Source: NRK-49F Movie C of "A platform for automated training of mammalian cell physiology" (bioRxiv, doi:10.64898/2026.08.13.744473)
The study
The authors built the Cell Trainer, a microfluidic perfusion plate plus a moving fluorescence microscope inside an incubator, which delivers timed chemical pulses to cultured mammalian cells and records their responses, on a fixed schedule or under feedback control.

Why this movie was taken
It is one of four chambers (A-D) from the feedback experiments; C appears to have been controlled at the same time as D. Rat kidney fibroblasts (NRK-49F) stably express ArcLight, a genetically encoded pH/voltage reporter (grey levels). Normal medium flows by default, with the controller off for the first 5 min. After that, whenever mean cell fluorescence exceeds a preset level, a 30 s pulse of acidic medium (pH 1-2) is given. Single panel, 10X objective, one image about every 20 s; no clock, scale bar or pulse marker is visible in the two frames seen. The movie is downsampled to 10% (about 5.6 µm per pixel, calculated from the stated calibration). The plots cover 30 min; whether the 118 frames match exactly is unsure.

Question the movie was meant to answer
How do ArcLight fluorescence and the cells behave over time under feedback-controlled acid delivery?

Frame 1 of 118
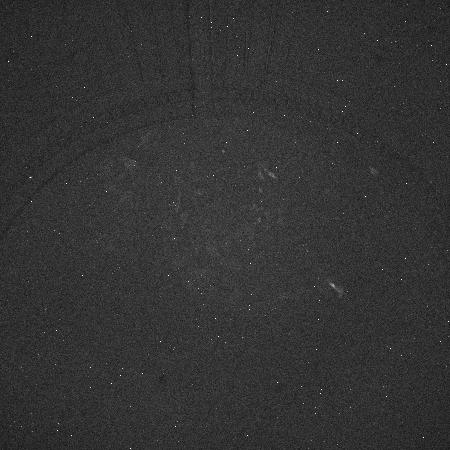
These are rat kidney fibroblasts under flowing medium, each carrying ArcLight, a voltage-sensing domain in the plasma membrane joined to a pH-sensitive GFP variant on its cytoplasmic side. From other work, ArcLight dims when the membrane depolarizes and when the cytosol acidifies, because protons quench the chromophore. Fibroblasts normally hold cytosolic pH near 7.2 with Na⁺/H⁺ exchangers and bicarbonate transporters, and keep a modest negative resting potential using K⁺ gradients. The experiment will challenge this balance: once the controller is on, mean fluorescence above a set level triggers 30 s of strongly acidic medium, so the cells' own recovery can call for the next pulse. Because acid can also depolarize cells, and pH 1-2 can injure them, brightness alone cannot separate pH, voltage and damage.

The cells should now be at their unstimulated baseline, since the controller is off at the start. ArcLight is barely above background in most of them: one slender, spindle-shaped cell stands out, with a few fainter elongated cells and patches elsewhere, as expected of fibroblasts. This unevenness probably reflects differing expression or attachment, though differing resting states are possible. The sharp, isolated points are probably camera noise, not cells. A single frame cannot show a response.

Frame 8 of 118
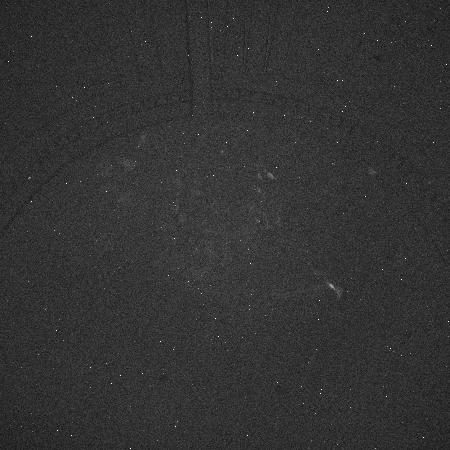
The fibroblasts are holding a steady resting state, as expected about 2 min 20 s in, before the controller can call for acid. ArcLight shows no shared brightening or dimming: the brightest spindle cell and the fainter cells near the middle keep roughly the same signal, with differences no larger than flicker. Cytosolic pH and membrane potential therefore probably stay near their set points, balanced by acid extrusion and K⁺ conductance, though signals this close to background could hide a small drift. The same cells stay bright or dim throughout, which fits stable differences in reporter expression better than fluctuating voltage.

The cells remain attached under flow and none travels. The spindle cell carries a broad forked end and a faint, thin process at the opposite end, a polarized fibroblast shape. Both show when the early images are averaged together, so they are lasting features, and their looking clearer now than in the softer first image is not evidence of growth.

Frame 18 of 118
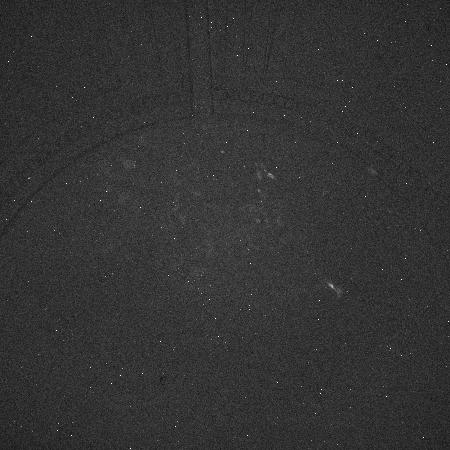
The fibroblasts still show no response resembling an acid challenge, although at about 5 min 40 s the controller should just have come on. ArcLight stays steady in the spindle cell and the brighter cell near the middle, while small differences in the fainter cells come and go like flicker. Either mean fluorescence has not crossed the threshold and no pulse has been given, or a pulse is too recent or its effect too weak to see. Strong acid reaching the cells would probably acidify the cytosol within tens of seconds and dim most of them together, and nothing of that kind appears. Proton extrusion and resting K⁺ conductance therefore probably still hold pH and voltage near baseline.

The cells keep their positions, so adhesion withstands the flow. The spindle cell keeps its forked end and thin process unchanged, with no sign of remodelling.

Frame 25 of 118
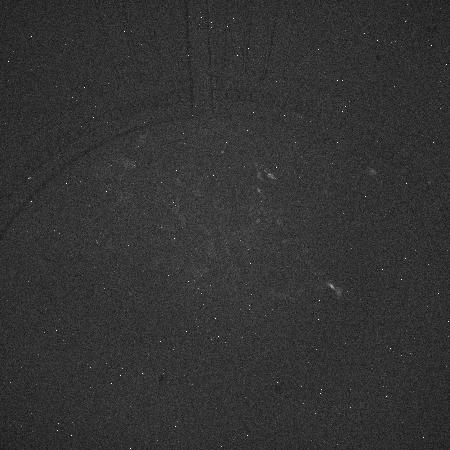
The fibroblasts remain in their resting state at about 8 min, roughly 3 min after the controller should have been enabled. ArcLight shows no shared fall and recovery: the spindle cell and the brighter cell near the middle keep a similar signal, and the slight brightening of the isolated cell near the chamber's edge is within the flicker seen before. A 30 s pulse should overlap at least one image, and restoring cytosolic pH after a strong acid load usually takes minutes, so a large response would be hard to miss in the brighter cells. Probably mean fluorescence has not crossed the threshold, although acid may have been delivered and diluted or buffered before reaching the cells. A small response in the dimmest cells could still be lost in noise.

The brighter cells neither round up nor detach, so there is no visible sign of acid injury.

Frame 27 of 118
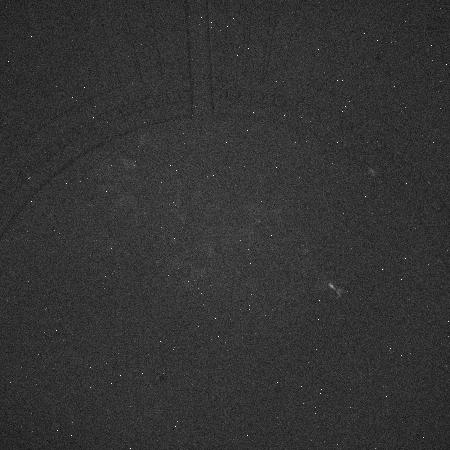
Several fibroblasts near the middle of the chamber have just lost their ArcLight signal, the first clear event in this movie. The cluster is unchanged at about 8 min 20 s, but by 8 min 40 s the brighter cell of its pair has only about a tenth of its signal and the dimmer cell about a quarter. The spindle cell and the isolated cell near the edge are still unchanged, and most others are only slightly dimmer, so a focus or illumination failure cannot explain it.

This probably marks an acid pulse: protons entering the cytosol faster than exchangers can expel them would protonate and quench ArcLight's pH-sensitive fluorophore. Depolarization may contribute, but in other cells 100 mV of it dims ArcLight by only about 35% [PMC4603945], far less than here. The cells may also have detached together, or their membranes may have failed; return of signal in the same places would favour reversible quenching.

The cells' mean signal did not climb before this loss, so no visible rise set it off. The uneven response, perhaps set by how acid spreads through the chamber, weakens my earlier expectation of near-uniform dimming.

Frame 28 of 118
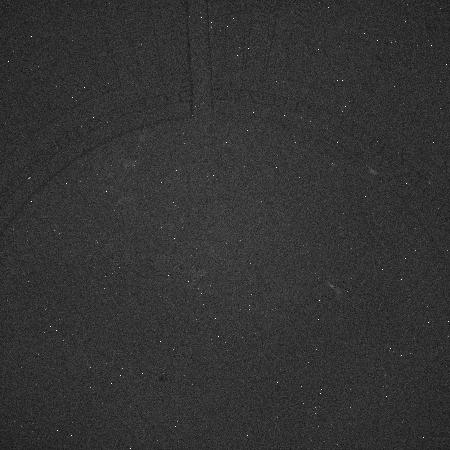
The quenching has now reached the spindle cell, the brightest fibroblast in the chamber. Its ArcLight signal was unchanged at 8 min 40 s but falls to about 40% by 9 min, leaving a dim trace of the same elongated outline in the same place. The cell has therefore neither washed away nor visibly rounded up; its cytosol is probably acidifying as protons outrun Na⁺/H⁺ exchange and buffering, with depolarization possibly adding to the loss. Slow leakage through damaged membrane cannot be excluded.

The middle cluster stays dark, and the loss is graded across the chamber: cells on the spindle cell's side typically keep about a fifth of their signal, those on the opposite side about two-thirds. With the spindle cell's delay of about one image, this suggests that acid arrives unevenly and is diluted toward the opposite side, or that cells differ in buffering. The isolated cell near the edge keeps its full signal, and the chamber walls stay equally sharp, so defocus is not causing the dimming. No recovery is visible yet.

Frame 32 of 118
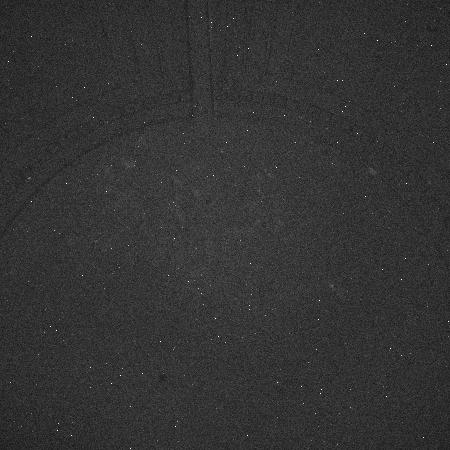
The fibroblasts reach their darkest point and then begin to recover. The spindle cell keeps about a fifth of its signal at 9 min 20 s and sinks into background only at 9 min 40 s. A trace returns near its forked end at 10 min, and by 10 min 20 s it has regained roughly a third, while small cells in the upper middle are faintly back too. The mean signal of the chamber's cells also climbs from 9 min 20 s onward, so this is more than flicker. The cytosol is probably starting to regain its pH as Na⁺/H⁺ exchangers and bicarbonate transporters remove the acid load after normal medium returns, with repolarization possibly contributing. Return in place argues against the spindle cell having washed away.

The isolated cell near the edge keeps its full signal throughout, and the patches on the opposite side lose only about a third. They are perhaps exposed to less acid, or emit light that depends less on pH. The spindle cell's long outline has not clearly returned, so injury or retraction remains possible.

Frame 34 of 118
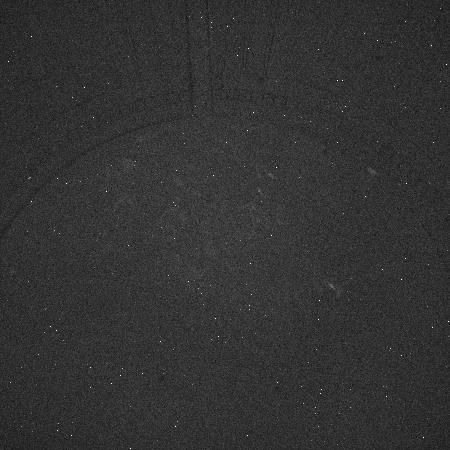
The fibroblasts are now clearly recovering from quenching. The spindle cell's ArcLight strengthens over two successive images to about half its starting level and by 11 min again traces a slanted, elongated body in its old place. Small cells near the middle also reappear at 10 min 40 s and become better defined. Their cytosol is probably returning toward resting pH as Na⁺/H⁺ exchange, bicarbonate uptake and buffering clear the acid load, with repolarization possibly adding signal.

The middle cells lost their signal within one image and the spindle cell within about three, whereas recovery is slower and still partial, as expected if protons flood in faster than transporters remove them. Washout or lasting rupture of the spindle cell now looks unlikely, as does the retraction I left open. The diffuse patches on the opposite side brighten little, but they had lost only about a third. Continued recovery would push mean fluorescence toward the threshold for another pulse.

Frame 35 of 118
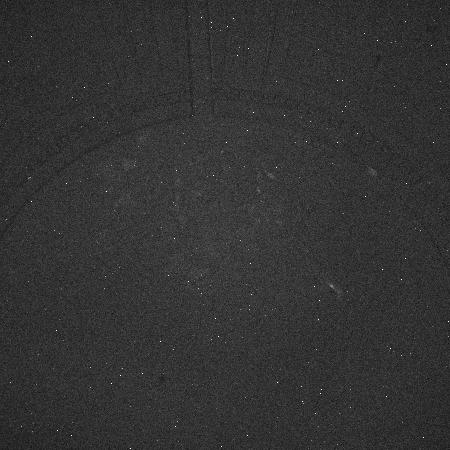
The fibroblasts continue to recover at about 11 min 20 s, and no new quenching appears. ArcLight strengthens again in the spindle cell body, now in its third successive image of gain and at roughly 60 to 65% of its starting level, and its long axis shows more fully as a bright body with a fainter tail. Proton export and bicarbonate uptake are therefore probably still raising cytosolic pH, with repolarization possibly adding signal. The return of the elongated shape suggests that the cell kept its spread form through the challenge, so its earlier shortened look was probably just dim signal.

The middle cells hold their regained signal, about half of baseline, with little further gain, and faint patches on the opposite side are slightly clearer. The isolated cell near the edge does not brighten, consistent with its having lost no measurable signal. The chamber walls keep the same sharpness, so the gain belongs to the cells and not to refocusing.

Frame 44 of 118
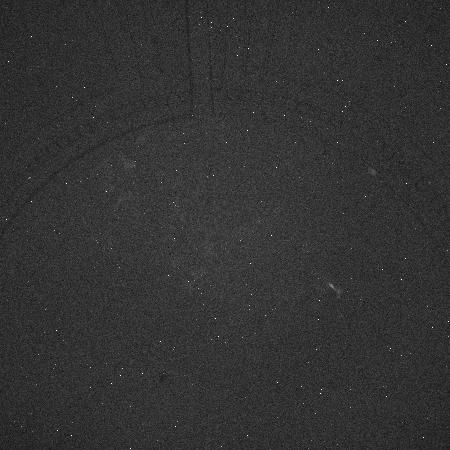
The middle fibroblasts have been quenched again, probably by a second acid pulse, after a recovery that may have helped trigger it. From 12 to 14 min the spindle cell regains about 85% of its starting ArcLight signal, the middle pair about 70%, and the cells on average about 90%. Proton extrusion had therefore brought cytosolic pH part of the way back, and any threshold must lie below the original baseline. Two small bright bodies, one in the upper middle and one toward the edge, regain less than half, an early hint of lasting injury or loss. By 14 min 20 s, within one image, the middle cluster drops into background. The spindle cell keeps its elongated shape and is at most slightly dimmer.

This repeats the first event's order, middle cluster first, about 5 min 40 s later. The repeat supports a consistent path of acid arrival, or stable differences in buffering, over random variation. It also argues against the first loss having been lethal in the middle cells, since they regained signal and could lose it again. The patches opposite and the isolated edge cell remain visible, and the chamber walls are equally sharp, so focus does not explain the loss.

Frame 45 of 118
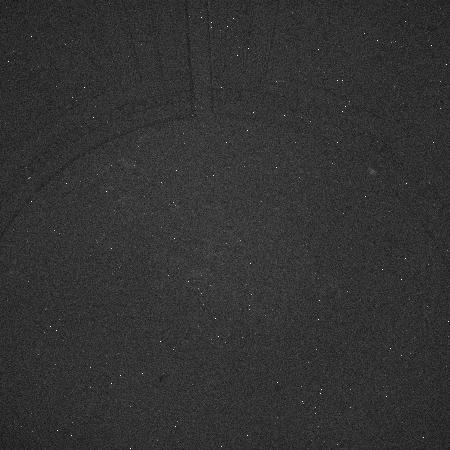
The second acid challenge has now quenched the spindle cell too, one image after the middle cluster. Its ArcLight is still clear at 14 min 20 s, but no outline remains above background at 14 min 40 s. The order matches the first event, strengthening the case for a repeatable acid path or stable differences between cells. Protons are probably again entering its cytosol faster than buffering and Na⁺/H⁺ exchange can deal with them, with depolarization possibly contributing.

The loss is more abrupt this time: the spindle cell drops to about a tenth in one image, against about 40% at the same stage before. Other cells do the same, with a typical signal of about a fifth against nearly a half, so the pulse's timing relative to the images, or a stronger pulse, explains this better than a weakened buffering reserve in one cell. The patches opposite weaken to roughly two-thirds, and the isolated edge cell stays within its usual flicker. The chamber walls keep their sharpness, so this is not a focus shift. Only a return in place would show that the spindle cell is still attached and intact.

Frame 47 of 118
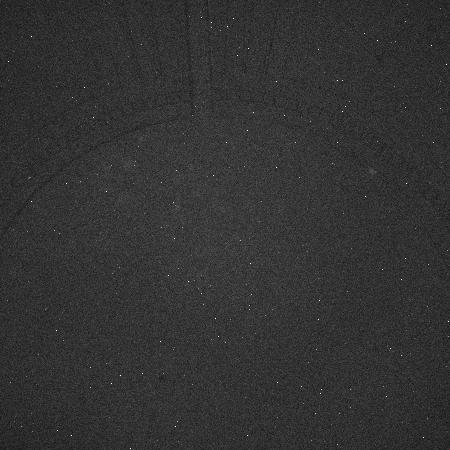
The fibroblasts remain quenched through 15 min 20 s, about a minute after the middle cluster first dimmed. The spindle cell and the middle pair stay at background in both new images, while cells on the opposite side again keep roughly two-thirds of their signal. Cytosolic pH is therefore probably still low where acid acted most strongly: even if normal medium has returned, Na⁺/H⁺ exchange and bicarbonate uptake have yet to clear the load. With the signal this low, the feedback controller should have no reason to call for more acid.

This dark phase matches the first event so far, when the spindle cell and middle cells returned about 1 min 20 s to 1 min 40 s after the cluster's loss, so the delay does not yet indicate weakened recovery. Barely visible spots in the upper middle at 15 min 20 s could be early recovery, but they are no larger than flicker. The isolated edge cell persists unchanged, again apparently unaffected. Whether the spindle cell remains attached is still unknown.

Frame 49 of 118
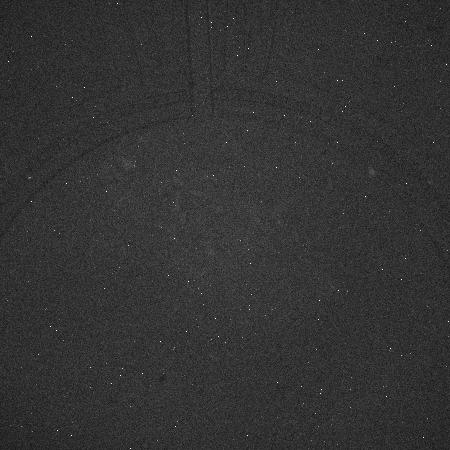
The fibroblasts are starting a second recovery. The middle of the chamber and the spindle cell stay dark through 15 min 40 s. At 16 min a weak signal reappears at the spindle cell's old place, about a quarter to a third of its starting level, and very faint patches show around the upper middle. The mean signal of the chamber's cells rises in the same image. This is about 1 min 40 s after the middle cluster was lost, much as in the earlier event, so the second challenge has not visibly delayed the onset of recovery. Na⁺/H⁺ exchange and bicarbonate uptake are probably beginning to clear the cytosolic acid load.

The spindle cell's outline is not yet recognizable, so its shape and membrane integrity remain unproven. The isolated edge cell and the chamber walls are unchanged, so the gain is not refocusing.

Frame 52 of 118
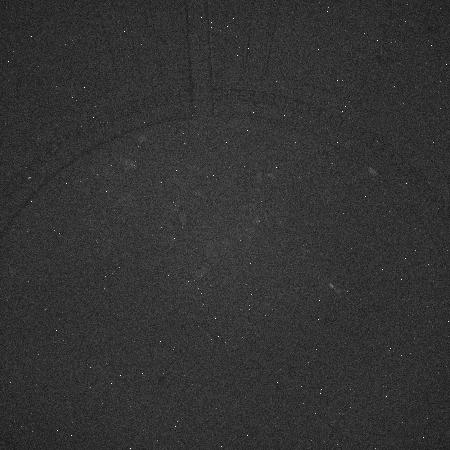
The fibroblasts are recovering from the second acid challenge, so the weak return at 16 min was real. ArcLight in the spindle cell then strengthens into a compact body with a fainter tail, reaching a little under half its starting level by 17 min. Its return in place shows that it stayed attached, and argues against lasting membrane rupture. Na⁺/H⁺ exchange, bicarbonate uptake and buffering are probably raising cytosolic pH again, with repolarization possibly contributing.

Small middle cells follow by 16 min 40 s to 17 min but remain barely above background, so recovery is still partial. Recovery starts after the same delay as before, but the spindle cell then climbs more slowly: one minute after its first clear return it is a little under half recovered, against roughly 60 to 65% in the first event. This could mean a larger acid load or slower proton export, although it is only one cell.

The isolated edge cell and the chamber walls do not change, so refocusing does not explain the gain.

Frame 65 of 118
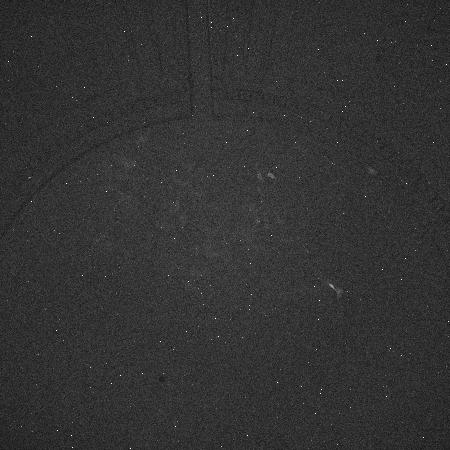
The fibroblasts complete most of their second recovery without another acid challenge. ArcLight in the spindle cell rises until about 20 min and then levels off just below its starting value, while the middle pair keeps gaining slowly. This fits rapid proton export by Na⁺/H⁺ exchange at low cytosolic pH, easing as pH nears its set point, with bicarbonate uptake and repolarization possibly contributing. The spindle cell takes nearly twice as long as in the first recovery (time constant about 2 min against 70 s), but the cells' mean returns at much the same pace, so a general slowing is not shown.

Recovery is not complete everywhere. A small cell just below the pair regains less than about half its signal, and a small bright body in the upper middle does not return at all. The brighter cell of the pair comes back compact, without the thin process that pointed away from its body before. Lasting acid injury, detachment or retraction in a minority of cells could explain this.

The middle cells have now gone 7 min since their last loss, against 5 min 40 s between the first two. The spindle cell regains its elongated body and forked end, showing no rounding or detachment.

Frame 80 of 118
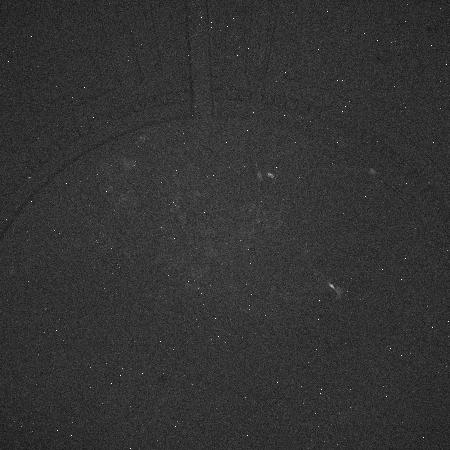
The fibroblasts have settled into a second steady state, with no new acid challenge visible between 21 min 20 s and 26 min 20 s. The earlier dark phases lasted well over a minute, so a similar quench would be hard to miss. ArcLight in the spindle cell changes no more than flicker. Proton export by Na⁺/H⁺ exchange, bicarbonate transport and resting acid production are probably back in balance, with membrane potential steady. In the last image the body of the brighter middle cell is about a quarter brighter than over the preceding minutes, while the other cells are unchanged. This may be a local change in that cell, such as contraction into a thicker body, but one image cannot show that it lasts.

The middle cells have now gone 12 min since their last loss. The cells' mean signal above background is about the same as just before the second loss, so neither slow recovery nor a lower plateau readily explains the missing pulse. A controller or delivery change is possible, or a reading that also includes the slowly falling background.

The spindle cell and the middle pair hold position, so they have withstood two challenges without visible detachment.

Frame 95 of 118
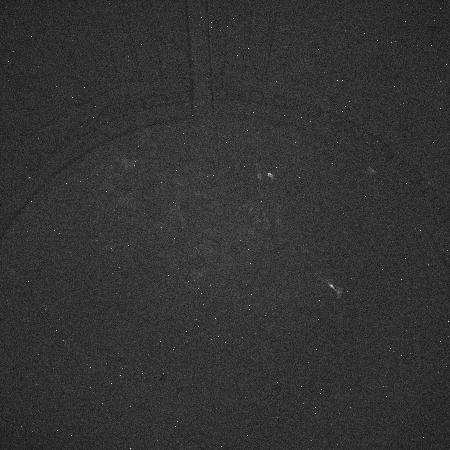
The fibroblasts hold their resting state from 26 min 20 s to 31 min 20 s, with no third quenching, but one of them has changed shape. The brighter cell of the middle pair keeps the brightening that appeared at 26 min 20 s: its body is about 45% brighter than in the minutes before and about a third brighter than at the start, while the signal extends only about half as far along its long axis as before the first challenge. The cell has probably contracted or rounded into a thicker body that gathers its ArcLight into a smaller area; a rise in pH alone would not shorten it. Delayed acid stress is possible, but spontaneous contraction would look the same.

The spindle cell stays steady and keeps its forked, spread shape. Proton extrusion, bicarbonate transport and metabolic acid production therefore probably remain balanced in most cells.

The middle cells have now gone 17 min without a loss, about three times the first interval. The cells' mean signal is slightly above its level just before the second loss, which argues against a lower plateau; a controller that has stopped calling for acid fits better.

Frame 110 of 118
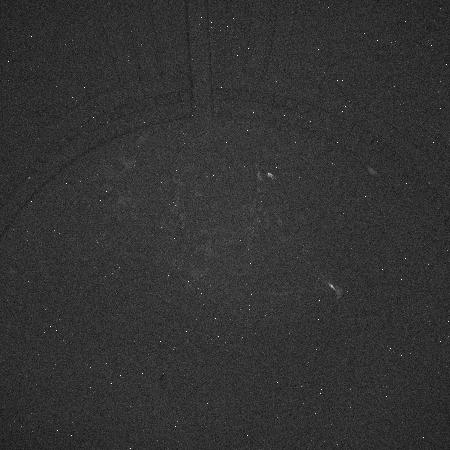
The fibroblasts stay at rest from 31 min 20 s to 36 min 20 s, with no third quenching. ArcLight holds in the spindle cell and in the brighter middle cell, which stays compact, so proton extrusion and acid production probably still balance, with no visible drift in voltage. The dimmer cell of the pair looks thinner and longer and the faint cells below it weaken, but both vary between images, so noise explains them better than remodelling or local acidification.

The middle cells have now gone 22 min without a loss. My earlier notes gave too little weight to the timing: the plots cover 30 min, so either images came faster than every 20 s or control had already ended. If it had ended, the absence of later pulses says nothing about the threshold, though the earlier quiet stretch still needs explaining. The spindle cell remains spread and attached, showing no delayed injury.

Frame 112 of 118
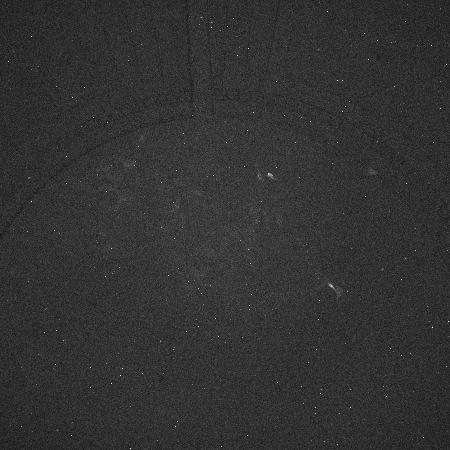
The fibroblasts stay at rest from 36 min 20 s to 37 min, with no new quenching. ArcLight holds in the spindle cell and the middle pair, so cytosolic pH and voltage probably remain balanced by proton extrusion and K⁺ conductance. The faint cells below the pair and the patches opposite vary between images without a sustained trend, as flicker does. The brighter middle cell keeps its compact shape, so its contraction is lasting.

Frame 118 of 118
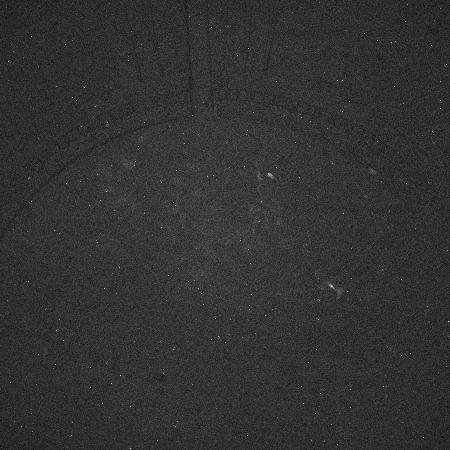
The fibroblasts end the movie at rest, with no third quenching from 37 to 39 min. ArcLight holds in the spindle cell and the middle pair, so cytosolic pH and voltage probably remain steady. The faint cells below the pair vary only within flicker.

Over the whole movie, the cells on the spindle cell's side twice lost most of their signal within one to three images and regained it over minutes, in place. This fits proton entry briefly outrunning export, although ArcLight cannot fully separate pH from voltage. The spindle cell keeps its forked, spread shape almost 25 min after the second challenge began, so it shows no visible delayed injury. Not every cell fared so well: the brighter middle cell ends compact and without its thin process, the small cell below the pair stays at about a third of its starting signal, one small bright body toward the edge is similarly dim, and another in the upper middle never returns.

Why acid delivery apparently stopped remains open. The cells' mean signal ends slightly above its level before the second loss, so a lower plateau is unlikely; the end of control, or a controller reading that differs from the cells' own contrast, could explain it.

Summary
NRK-49F fibroblasts hold cytosolic pH and membrane potential steady by balancing proton export, bicarbonate transport, acid production and K⁺ conductance. ArcLight dims with acidification or depolarization. Until 8 min 20 s the cells stayed at baseline. By 8 min 40 s the middle cells had lost most of their signal; the spindle cell fell to about 40% at 9 min and to background at 9 min 40 s. This probably marks an acid pulse, with protons entering faster than the cells could buffer or expel them. Signal was returning in place by 10 min 20 s and reached about 90% of baseline on average by 12 to 14 min. A second, sharper loss followed in the same order, at 14 min 20 s and 14 min 40 s. Recovery began at 16 min and levelled off in the spindle cell at about 20 min. No further quenching appeared before 39 min. The spindle cell stayed attached and spread, but a few small cells or bodies never regained their signal and one middle cell became compact. Times assume one image every 20 s; if the images span the 30 min plotted, all are about a quarter shorter.

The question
The movie answers the question partly. ArcLight falls within one to three images and recovers over minutes, twice (frames 27–43 and 44–65), as expected if acid quenches the reporter and transporters then restore pH. The middle pair and spindle cell lose around 90% or more, whereas 100 mV of depolarization dims ArcLight by about 35% in other cells [PMC4603945], so acidification probably dominates. Companion chambers A, B and D show similar dips, five, two and two in number, at different images. Recovery before the second loss fits feedback, but no rise in mean signal precedes the first, and without pulse marks or a threshold the movie cannot prove that fluorescence triggered acid. The long quiet period (frames 65–118) is unexplained: mean cell signal there equals or slightly exceeds its level before the second pulse, so a lower plateau does not account for it. Control may have ended, though chamber A dips as late as image 102, or the controller may use a reading that includes the slowly falling background.

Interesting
First, the loss is graded across the chamber. The middle pair dims one image before the spindle cell in both events, and cells on that side fall to about a fifth or less while those opposite keep about two-thirds. Acid may reach them as a stream that is diluted sideways, or the cells may buffer differently. I am confident of the pattern, not the cause. Dye added to the pulse, or reversed flow, would separate these.

Second, the isolated edge cell kept its full signal in both events (frames 28 and 45), while the chamber walls stayed equally sharp, so focus is not the reason. It may lie in sheltered flow, resist acid, or emit pH-insensitive light, even being debris. Unlabelled controls, a viability dye and calibration with nigericin in high-K⁺ buffers would help.

Third, damage looks selective. The brighter middle cell lost its thin process across the challenges and became abruptly more compact and brighter at about frame 80, while the spindle cell kept its fork. Three small bodies ended below a third of their signal, and companion chambers also contain one to four such losses. Acid might rupture membranes, weaken adhesion or contract actin in some cells only. Confidence is good for the changes, low for the cause. Full-resolution imaging with a membrane or actin marker, alongside unpulsed chambers, would test this.

